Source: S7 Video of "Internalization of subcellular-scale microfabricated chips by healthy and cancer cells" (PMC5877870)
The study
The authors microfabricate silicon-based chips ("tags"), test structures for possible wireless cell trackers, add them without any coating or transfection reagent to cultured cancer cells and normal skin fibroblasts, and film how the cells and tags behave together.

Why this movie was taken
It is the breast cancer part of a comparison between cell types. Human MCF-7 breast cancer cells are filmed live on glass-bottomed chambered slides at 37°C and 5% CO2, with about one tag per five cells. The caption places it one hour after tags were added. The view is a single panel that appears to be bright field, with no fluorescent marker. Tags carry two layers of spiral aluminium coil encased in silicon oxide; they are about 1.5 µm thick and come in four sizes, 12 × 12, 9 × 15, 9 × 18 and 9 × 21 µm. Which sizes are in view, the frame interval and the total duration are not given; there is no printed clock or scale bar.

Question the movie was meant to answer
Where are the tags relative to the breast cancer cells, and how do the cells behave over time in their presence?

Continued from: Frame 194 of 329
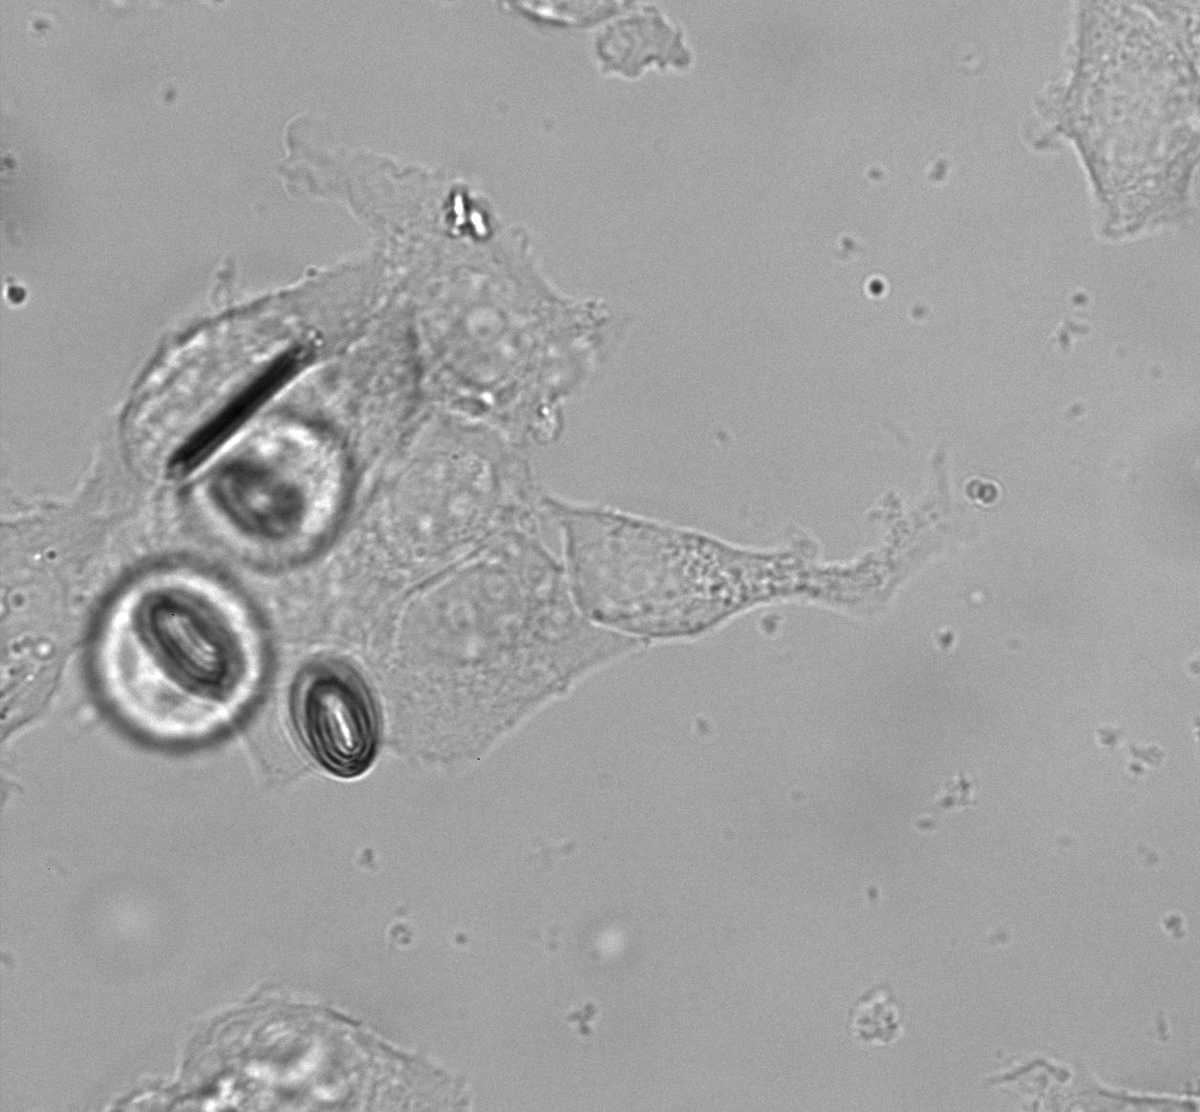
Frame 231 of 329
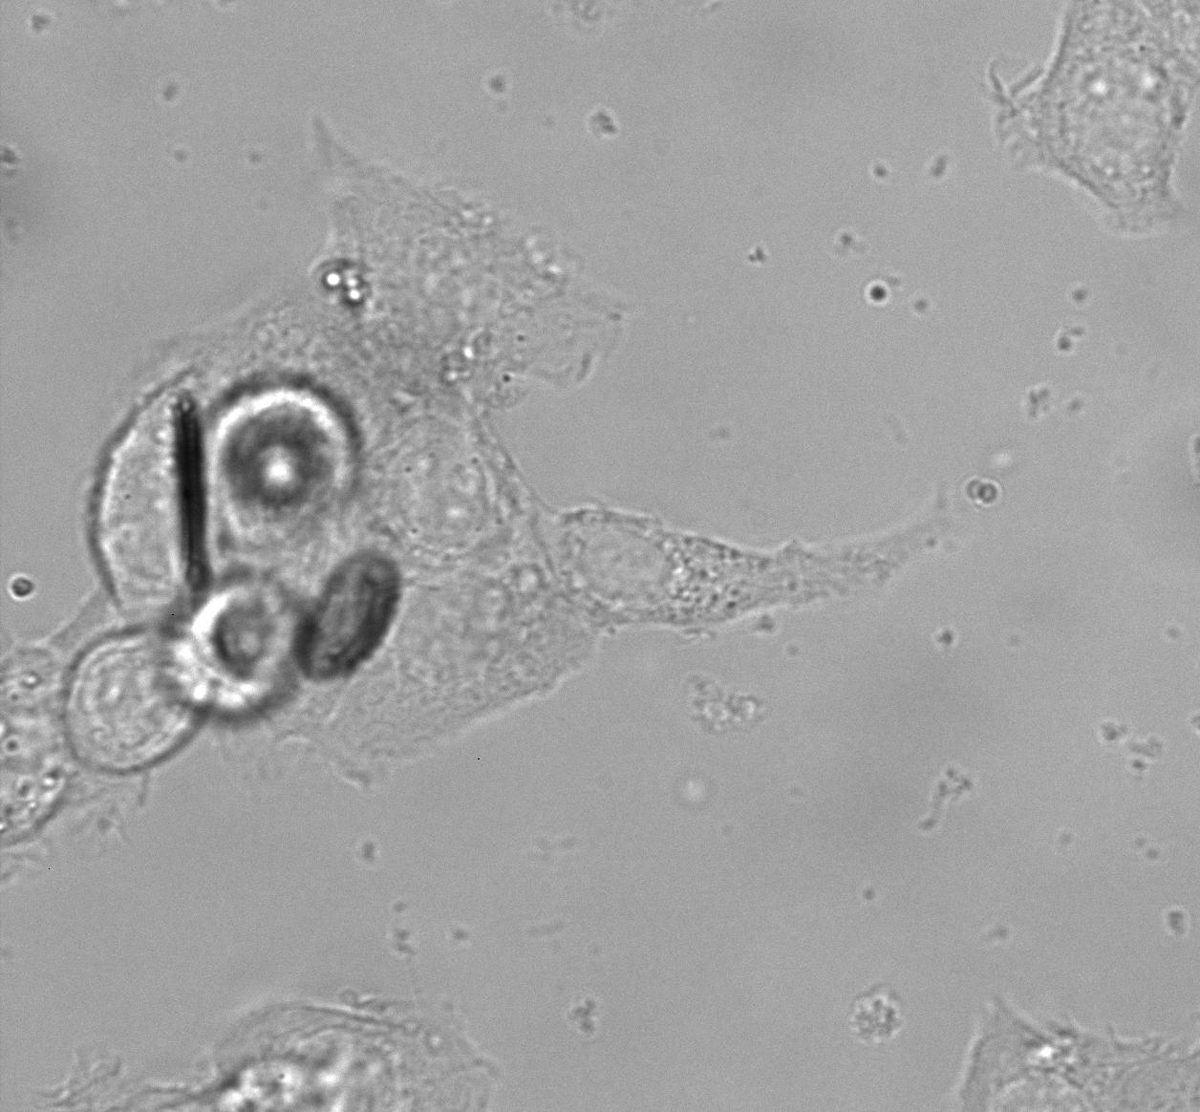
The rounded cell divides, confirming mitotic rounding over simple detachment. Within three frames at the start of the interval, its sphere becomes two round daughters joined at a narrow contact. One end of the second tag lies at the furrow as it closes, and then the whole chip is with one daughter, so this chip did not block cleavage. Such a rigid body cannot be shared like small vesicles, and its position relative to the furrow probably decided which daughter kept it. Staying with its cell through rounding and division strengthens the case for uptake, though firm surface attachment could do the same.

The tag-free daughter then loses its halo and reveals a nucleus, consistent with re-adhesion and nuclear reassembly. Its tag-bearing sister stays smaller in outline, bright-edged and lumpy, with its chip tilted steeply; the chip may slow spreading, but one pair cannot show that.

The first tag touches this sister, tilts and moves inward over the sheet, still apparently surface-bound. The fourth tag's cell domes further as its chip turns back toward face-on, out of focus, while the third chip swings upright along their border. The sheet's ragged upper tongue retracts, then a broader lamella replaces it.

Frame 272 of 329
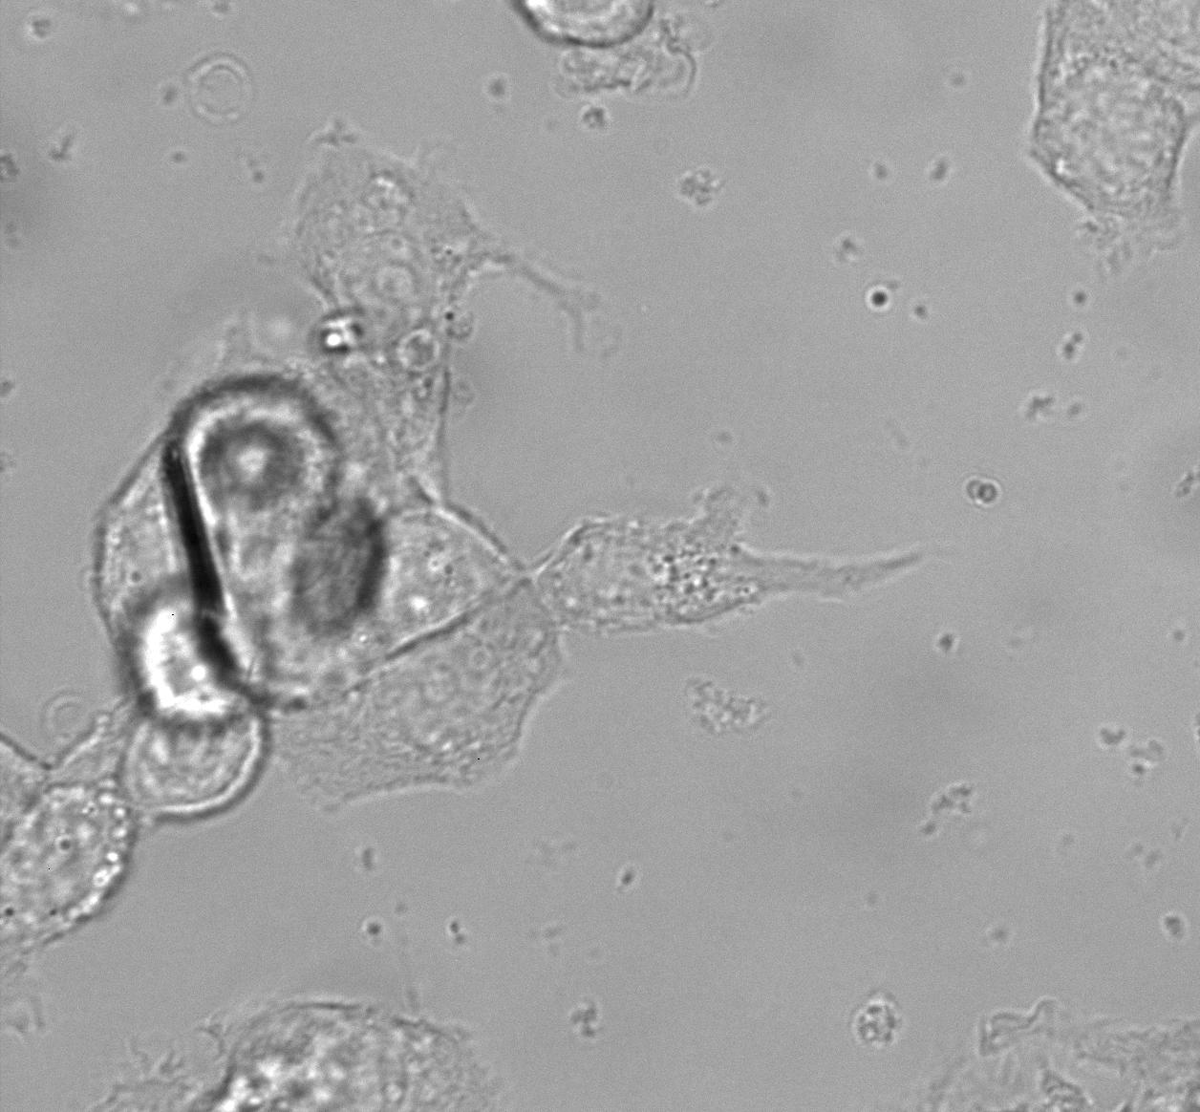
The sheet is being pulled into tighter, tension-bearing shapes, and the two daughters still have not flattened into it. The tag-free daughter first spreads and almost loses its outline, then rounds up midway, sends out a brief pointed protrusion and rounds again, so its re-adhesion was reversible. Its tag-bearing sister stays a bright sphere while its chip turns edge-on and settles against the border facing the fourth tag's cell. With both daughters rounded, the chip alone cannot explain the poor spreading.

The first tag slides farther inward and ends within the outline of the domed, fourth-tag-bearing region. It changes tilt and focus there, so either a cell has climbed around it or it rides on top. The third chip stays along the same border, and the fourth stays a defocused ring, close to face-on.

The junction beneath these cells becomes straight and sharp, meeting the granular cell at a narrow point, probably under actomyosin tension. The upper lamella contracts into a necked lobe with one thin, forked process.

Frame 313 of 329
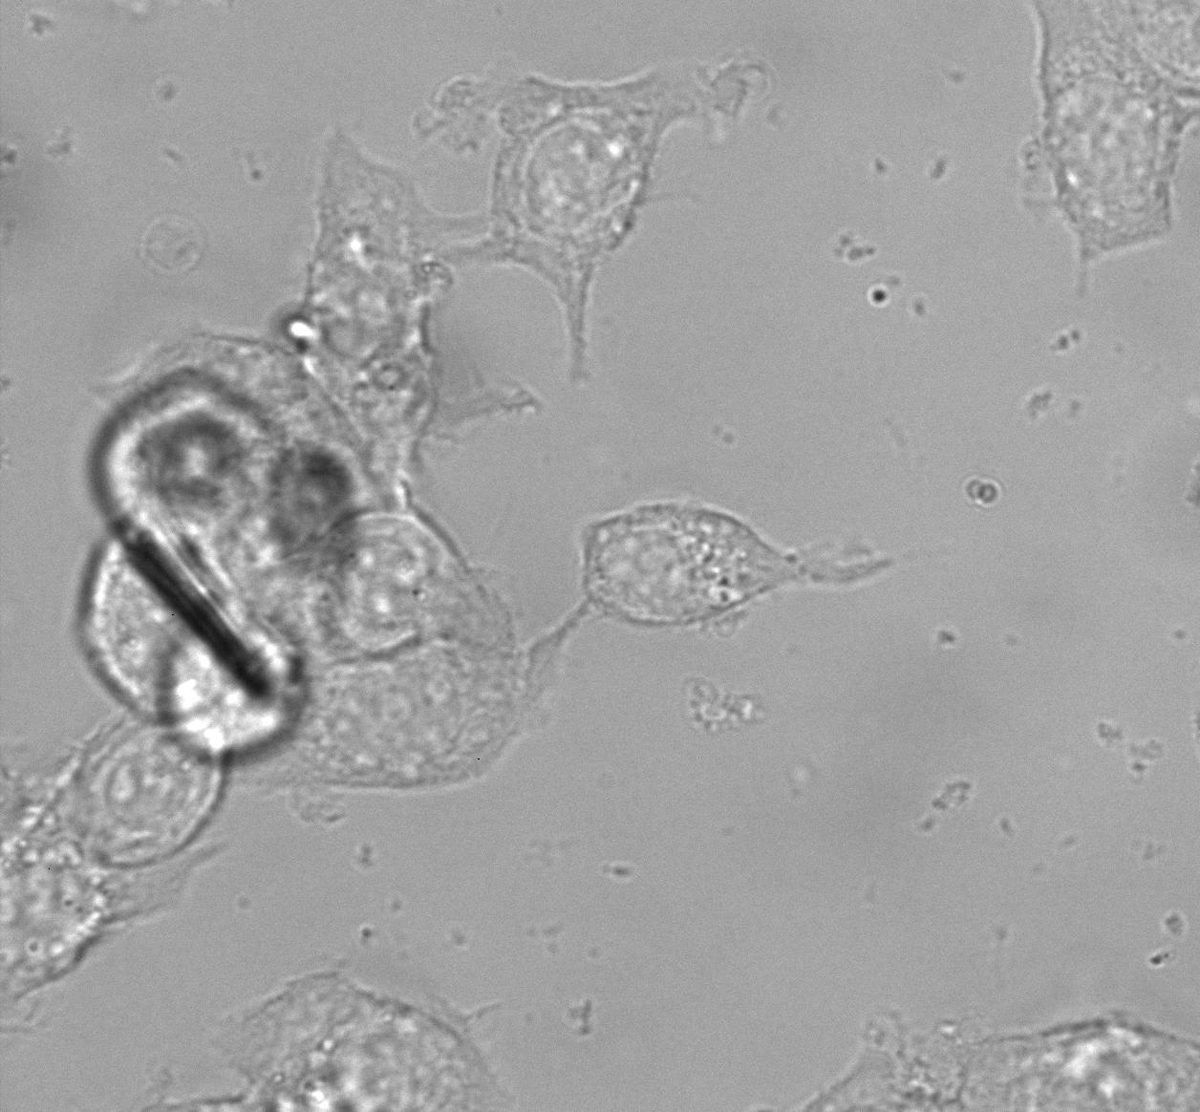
The sheet loses tension on one side and gains a cell on the other. The granular cell rounds its body and pulls away, mostly in the second half, until one thin tether remains, probably a stretched remnant of the junction. As this happens the straight junction it met becomes curved and less sharp, consistent with released actomyosin pull. A round cell meanwhile comes in from the upper border, touches the upper lobe's process about midway, then quickly flattens, showing its nucleus, ruffling corners and thin strands to the lobe.

The tag-free daughter flattens again against its outer neighbour. Its tag-bearing sister stays bright and rounded, which makes slow spreading with the chip more plausible, though still from one pair.

The second and third chips swing together with the domed cells, and their kinked profile straightens and shortens, so they probably overlap across that border. The first turns edge-on, then defocuses, yet stays within the domed outline; the fourth stays close to face-on and out of focus. All four follow their cells, inside or on top.

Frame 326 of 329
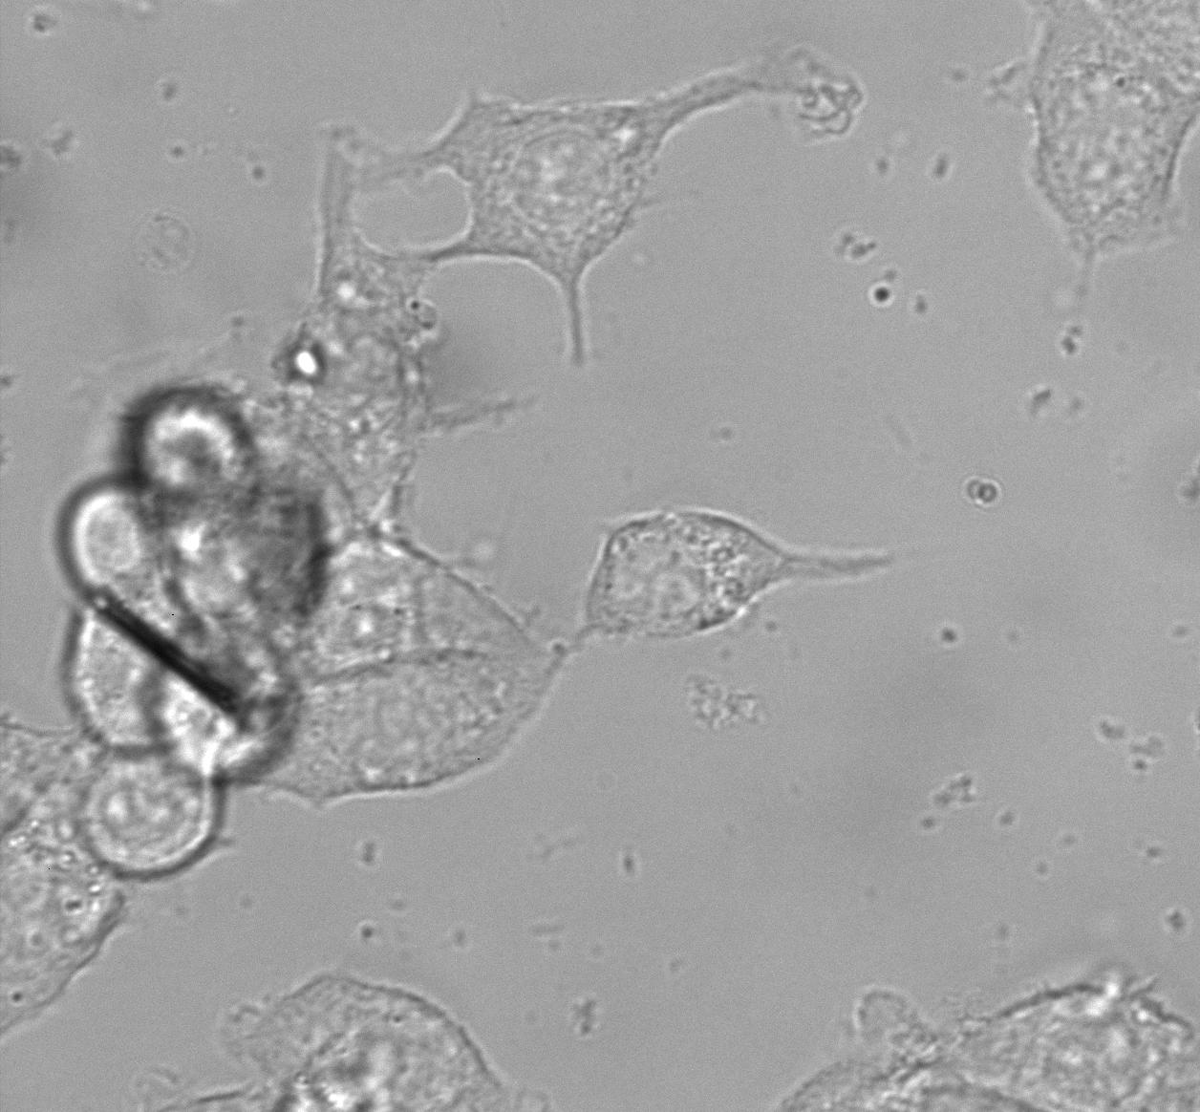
The domed cell carrying the fourth tag breaks its single smooth outline into lobes. A notch appears beside the dark paired chips about midway and deepens within about four frames, as fast as the earlier cleavage, leaving a round lobe above, an oval one at the free side and a broader mass. The dark patch in that mass is the first tag, which defocuses and broadens there without leaving it. Cortical contraction and blebbing could make three unequal lobes. So could a three-way cleavage after long rounding; MCF-7 cells have divided into more than two after heat stress (PMC6721694), but no chromosomes are visible here to decide. The fourth tag probably stays with the upper lobe, though defocus hides it. The thin sheet above the dome withdraws late.

The two overlapping chips swing together with their cells, and their profile thins toward a single edge. The tag-free daughter rounds up again.

Tension returns on the granular cell's side: the tether shortens, and the sheet is drawn to a point with sharper borders. The newcomer consolidates its ruffled corner and strands into two bridges around a curved gap, suggesting actomyosin tension, while its opposite process lengthens with a ruffled tip.

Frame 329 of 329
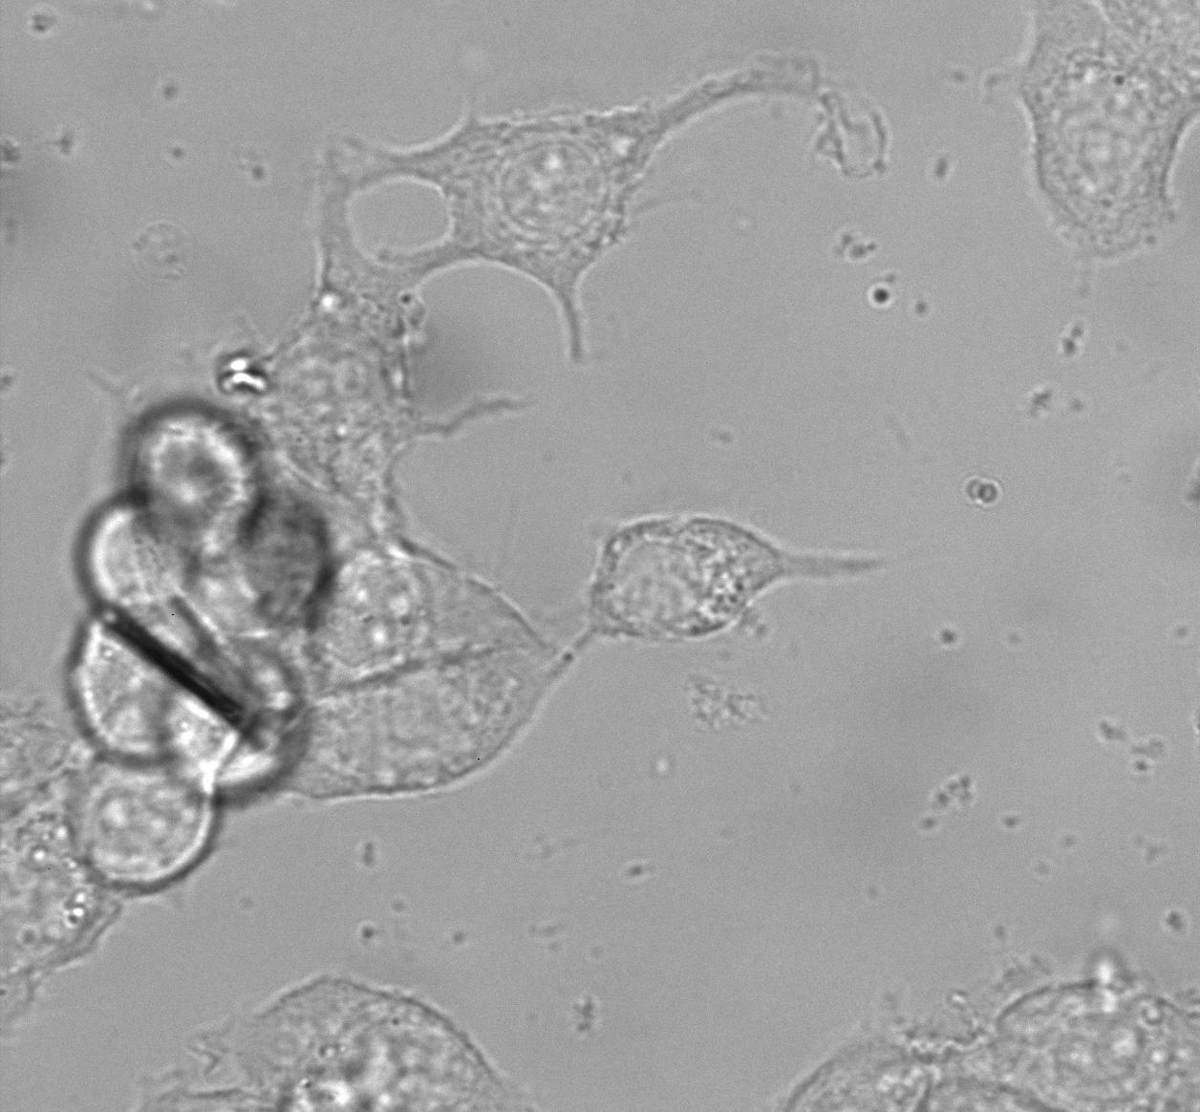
The lobed, fourth-tag-bearing cell holds its new shape. The upper lobe broadens and a bright seam separates it more clearly from the mass holding the first tag, while the oval lobe shifts inward. No lobe is resorbed over these three frames, which slightly favours late division over transient blebbing, but without visible chromosomes or a known frame interval both remain possible.

The dark edge-on profile keeps the full length of the 21 µm chip, so it is the third tag. A shorter, fainter grey face opens beside it, probably the second tag, so the two chips tilt apart while staying with their cells. The tag-free daughter stays rounded as its outer neighbour thins and draws back its edge.

The newcomer tightens its link to the sheet: its two bridges close around a smaller, rounder opening, probably through actomyosin contraction and cadherin contact. Its opposite tip keeps ruffling. The sheet's lower margin smooths and the granular cell keeps its tether.

The movie thus ends with tags closely associated with migrating, spreading cells, including one that divided; uptake is plausible but unproven.

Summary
MCF-7 cells grip the glass through adhesions, push out actin-driven lamellae, pull with actomyosin and probably hold one another through E-cadherin. Times are frame numbers, because no interval is known. At frame 1 most cells are rounded and weakly spread, and at least two tags touch the central cluster. By frames 4–14 the cluster, partly riding on a flat cell, migrates and carries its tags. One is towed by a single tip, about 36 µm by frame 12 if the chips' sizes set the scale. A fourth tag is recognisable by frames 16–20. A neighbouring four-cell island touches the group at about frames 30–34, lets go, and joins it from about frame 63. By frames 112–153 the cells flatten into a continuous sheet with four tags in or on it. A tag-associated cell rounds at about frames 174–182 and cleaves at 195–197, with its tag going to one daughter. From frame 272 to the end, contraction reshapes the sheet: a granular cell pulls out to a tether, a newcomer attaches and spreads, and the tag-bearing region stays domed and becomes lobed. Adhesion thus outlasts repeated spreading, rounding and retraction.

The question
The movie answers it partly. It clearly shows tags closely associated with cells: they travel with the cluster (frames 1–20), stay with cells as these flatten (71–153), and one passes through a division (194–231). The cells keep migrating, spreading and forming junctions, and one divides, so the tags do not visibly prevent these behaviours. Location is less certain. The first tag clearly projects beyond its cell at frames 10 and 71, which indicates surface attachment then. The second, third and fourth usually stay within cell outlines, which fits uptake, but bright field cannot separate inside from on top. No engulfment is resolved, and no untagged control culture is shown.

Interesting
1. One daughter inherits the whole tag and stays rounded longer than its sister (frames 197–313). A rigid chip may hinder spreading after division. In a companion MCF-7 movie, two chip-free daughters both lost their halos within about 40 frames of cleavage, though frame intervals may differ. The one-sided inheritance is fairly certain, but the delay rests on one pair and the sister also rounds repeatedly. Many tagged and untagged divisions, with actin and chromatin labels, would test it.

2. The first tag moves from a tip-held, towed position to the sheet margin, then inward to the domed cells (frames 10–272), assuming the tag that re-enters view is the same one. Rearward cortical actin flow may carry surface cargo toward a site of uptake. The movement is clear, the mechanism a guess. Actin imaging with a membrane dye, plus Arp2/3 or myosin inhibition, would test it.

3. The fourth tag's cell domes from about frame 188, far longer than the other cell stayed round, and splits into three lobes at frames 320–324. Its chip may weaken adhesion, or it may be a mitosis delayed and ending in a three-way cleavage, perhaps helped by the chip. Confidence is low, since blebbing looks similar and the third tag's cell flattened earlier. Chromatin and membrane labels with confocal volumes could separate these.

